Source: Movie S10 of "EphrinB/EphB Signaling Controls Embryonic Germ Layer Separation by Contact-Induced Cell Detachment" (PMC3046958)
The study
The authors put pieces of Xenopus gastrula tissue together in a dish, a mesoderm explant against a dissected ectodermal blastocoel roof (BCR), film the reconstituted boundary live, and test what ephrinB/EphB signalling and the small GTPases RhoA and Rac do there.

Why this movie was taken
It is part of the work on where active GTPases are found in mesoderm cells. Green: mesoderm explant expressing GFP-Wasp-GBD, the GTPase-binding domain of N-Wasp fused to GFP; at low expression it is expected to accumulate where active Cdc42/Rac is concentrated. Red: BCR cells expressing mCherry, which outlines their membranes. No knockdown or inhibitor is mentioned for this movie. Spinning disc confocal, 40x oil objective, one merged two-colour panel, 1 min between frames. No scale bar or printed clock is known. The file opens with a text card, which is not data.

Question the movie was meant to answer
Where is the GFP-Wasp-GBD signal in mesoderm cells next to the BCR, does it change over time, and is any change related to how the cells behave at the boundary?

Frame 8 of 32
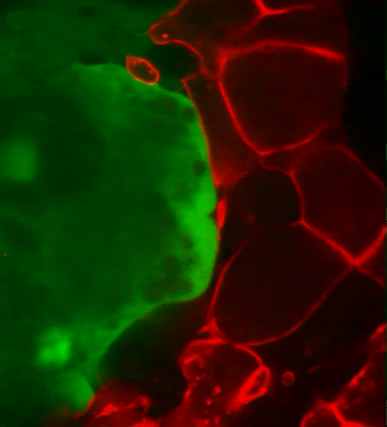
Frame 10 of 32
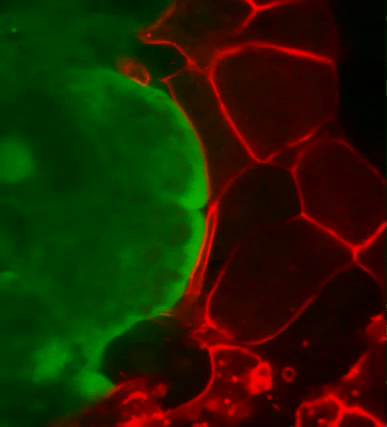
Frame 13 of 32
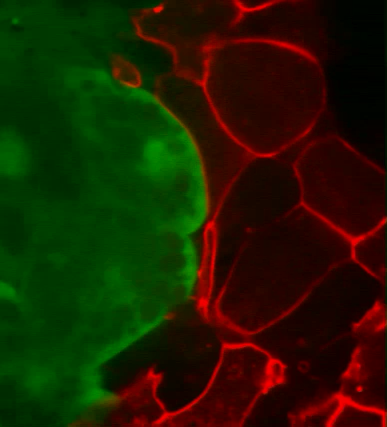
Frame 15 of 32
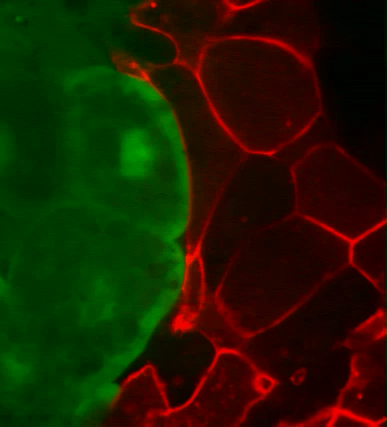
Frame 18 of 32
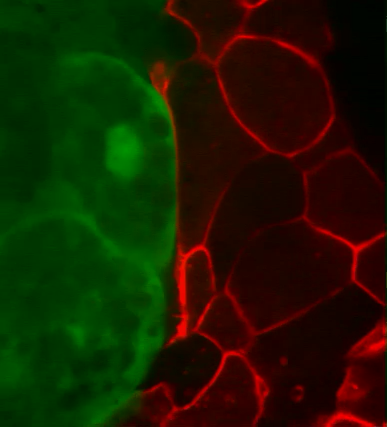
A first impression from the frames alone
Both original ectodermal contact cells are replaced at the interface by two other BCR profiles within about half an hour. Seen: early on, the upper mesoderm cell touches the narrow BCR cell and the lower one touches the large BCR cell. A thin double-membrane sliver appears at frames 8-9, closes into a profile by 13 and widens into a full cell by 24-32 in front of the large cell. The small loop at the upper shoulder becomes a double-membrane blade (23-27), then a cell-like profile (28-32) in front of the narrow cell. By frame 32 both original partners lie in a second row in this plane. Inference: ectodermal cells may wedge or spread into the boundary row, so contact could turn over on the ectodermal side as well as by mesodermal detachment. Radial intercalation is known in the Xenopus BCR. A slow focal shift through a tilted interface could mimic this.

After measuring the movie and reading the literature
New ectoderm cell outlines appear at the boundary
In this one-plane movie two new ectoderm cell outlines come to lie against the mesoderm within half an hour, but the movie cannot tell whether those cells moved in or were already just above or below the plane and came into view, which seems somewhat more likely.

The test that would decide this, a z-stack following each ectoderm cell, cannot be run: the movie has one plane. What follows separates what is seen from what is inferred.

Seen: both claimed outlines (2 of 2) appear between the mesoderm and the earlier ectoderm cells. The lower one is a sliver at frame 9, closed by 13, and grows from 210 to 6421 px; the upper one reaches 4442 px by frame 32. The lower newcomer is brighter inside than the narrow cell (42 against 23 grey levels) and is probably a separate cell; the upper one is not distinguishable.

The first account needs correction. The large cell was hidden first by its dark neighbour. The 'original' narrow cell had itself just opened out from two small outlines, and its upper corner may still face the cleft at the end. The mesoderm also slides: its nucleus moves 66 px along the boundary between frames 13 and 30 against 31 and 9 px for two roof vertices.

Inferred: the cells were probably already just out of plane (about 55%). Broad haze, as from a membrane cut face-on, precedes opening clearly in 3 of 5 emerging outlines and less so in a fourth, and two of the five lie away from the mesoderm. The mesoderm nucleus appears at 12-13 and is gone by 32. Against this, the upper newcomer shows only weak haze, the first sliver shows no haze rise, the nucleus stays in plane for about 18 minutes, a back cell loses only 7% of its area while the newcomer triples, and no whole-field focus jump was found.

Real spreading into space left by the mesoderm remains possible (about 35%). Wild-type Movie S1 has one clear event: a gap opens at frame 8, haze fills it, and a roof cell outline stands there by 14-16 while the cell behind stays at 6434-6442 px. S3 is ambiguous, S9 shows none. Ectoderm control S6 shows none in 16 frames, but in S2 a slender outline also becomes visible early, so specificity to mesoderm is untested.

The paper prints the sliver in Figure 8B without comment and describes two-sided detachment and mesoderm filling gaps. Radial intercalation in this tissue is known, but toward the outer layer. Replacement of contact cells is not established.

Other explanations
1. Real spreading of BCR cells into space left by retreating mesoderm (about 35%).
FOR: the mesoderm edge beside P1 retreats (frames 12-29). In 1 S1 event a gap opens at 8, haze fills it at 9-11, a closed BCR outline stands there by 14-16, and the BCR cell behind is unchanged (6442, 6442, 6434 px at 10, 12, 14) with BCR drift 1.8 px per frame or less from frame 9. P2's weak haze fits lateral growth.
AGAINST: the S1 event also starts as haze; one event only; no z data; P1 first lies tight against the lower mesoderm cell (9-12), before the wide gap.

2. True radial intercalation or wedging into the boundary row (about 5%).
FOR: it occurs in this tissue; L shrinks from 9603 to 6339 px (18-32) as P1 grows.
AGAINST: the published movement is toward the outer layer; rows in this plane are not shown to be radial tiers (Fig 1A, B); no cell is seen passing between two others. Needed tests (z-stacks, mosaic label, ephrin/Eph depletion) not available or not run.

3. P1 or P2 is a lobe of N or of a neighbour (about 5%).
FOR: P1 starts at N's lower tip; P2 and N are equally bright.
AGAINST: closed membranes; P1 brighter than N.

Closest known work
PMC3046958 (source; opened, passages and Figs 1, 6, 7, 8) is nearest: same movie, two-sided detachment, protrusions into the cleft, mesoderm moving into gaps. Left as new, if real: ectoderm cells taking over contact positions.
PMC4865533 (opened, passages): radial intercalation of Xenopus BCR deep cells toward the superficial layer; same tissue, other direction, no mesoderm boundary.
PMC5537356 (opened, keyword passages): detachment rates at ectoderm-mesoderm contacts; nothing found there on ectoderm partner turnover.
PMC4172438 (opened, keyword passages): ephrin/Eph pairs at this boundary; nothing found there on it.
PMC3744077 (not opened, abstract only): zebrafish deep-cell intercalation tracked in 3D.

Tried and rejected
- Single focus jump by zone correlation: none found; the interface zone changes most at 23-28 (r 0.55-0.70) with the rear at 0.81-0.91, but shifts hit the search limit. This speaks against a simple whole-field jump.
- BCR outer edge as tilt readout: moves left to about frame 16, then back; uninformative.
- Haze as a universal sign of emergence: failed, clear in only 3 of 5 and weak in P2, so re-sectioning was lowered from 60 to 55%.
- Ectoderm controls as clean negatives: withdrawn after denser viewing of S2.
- Watershed contact lengths, leaked areas and S1 areas after frame 14: not used.
- Saturation, repeated frames: none.

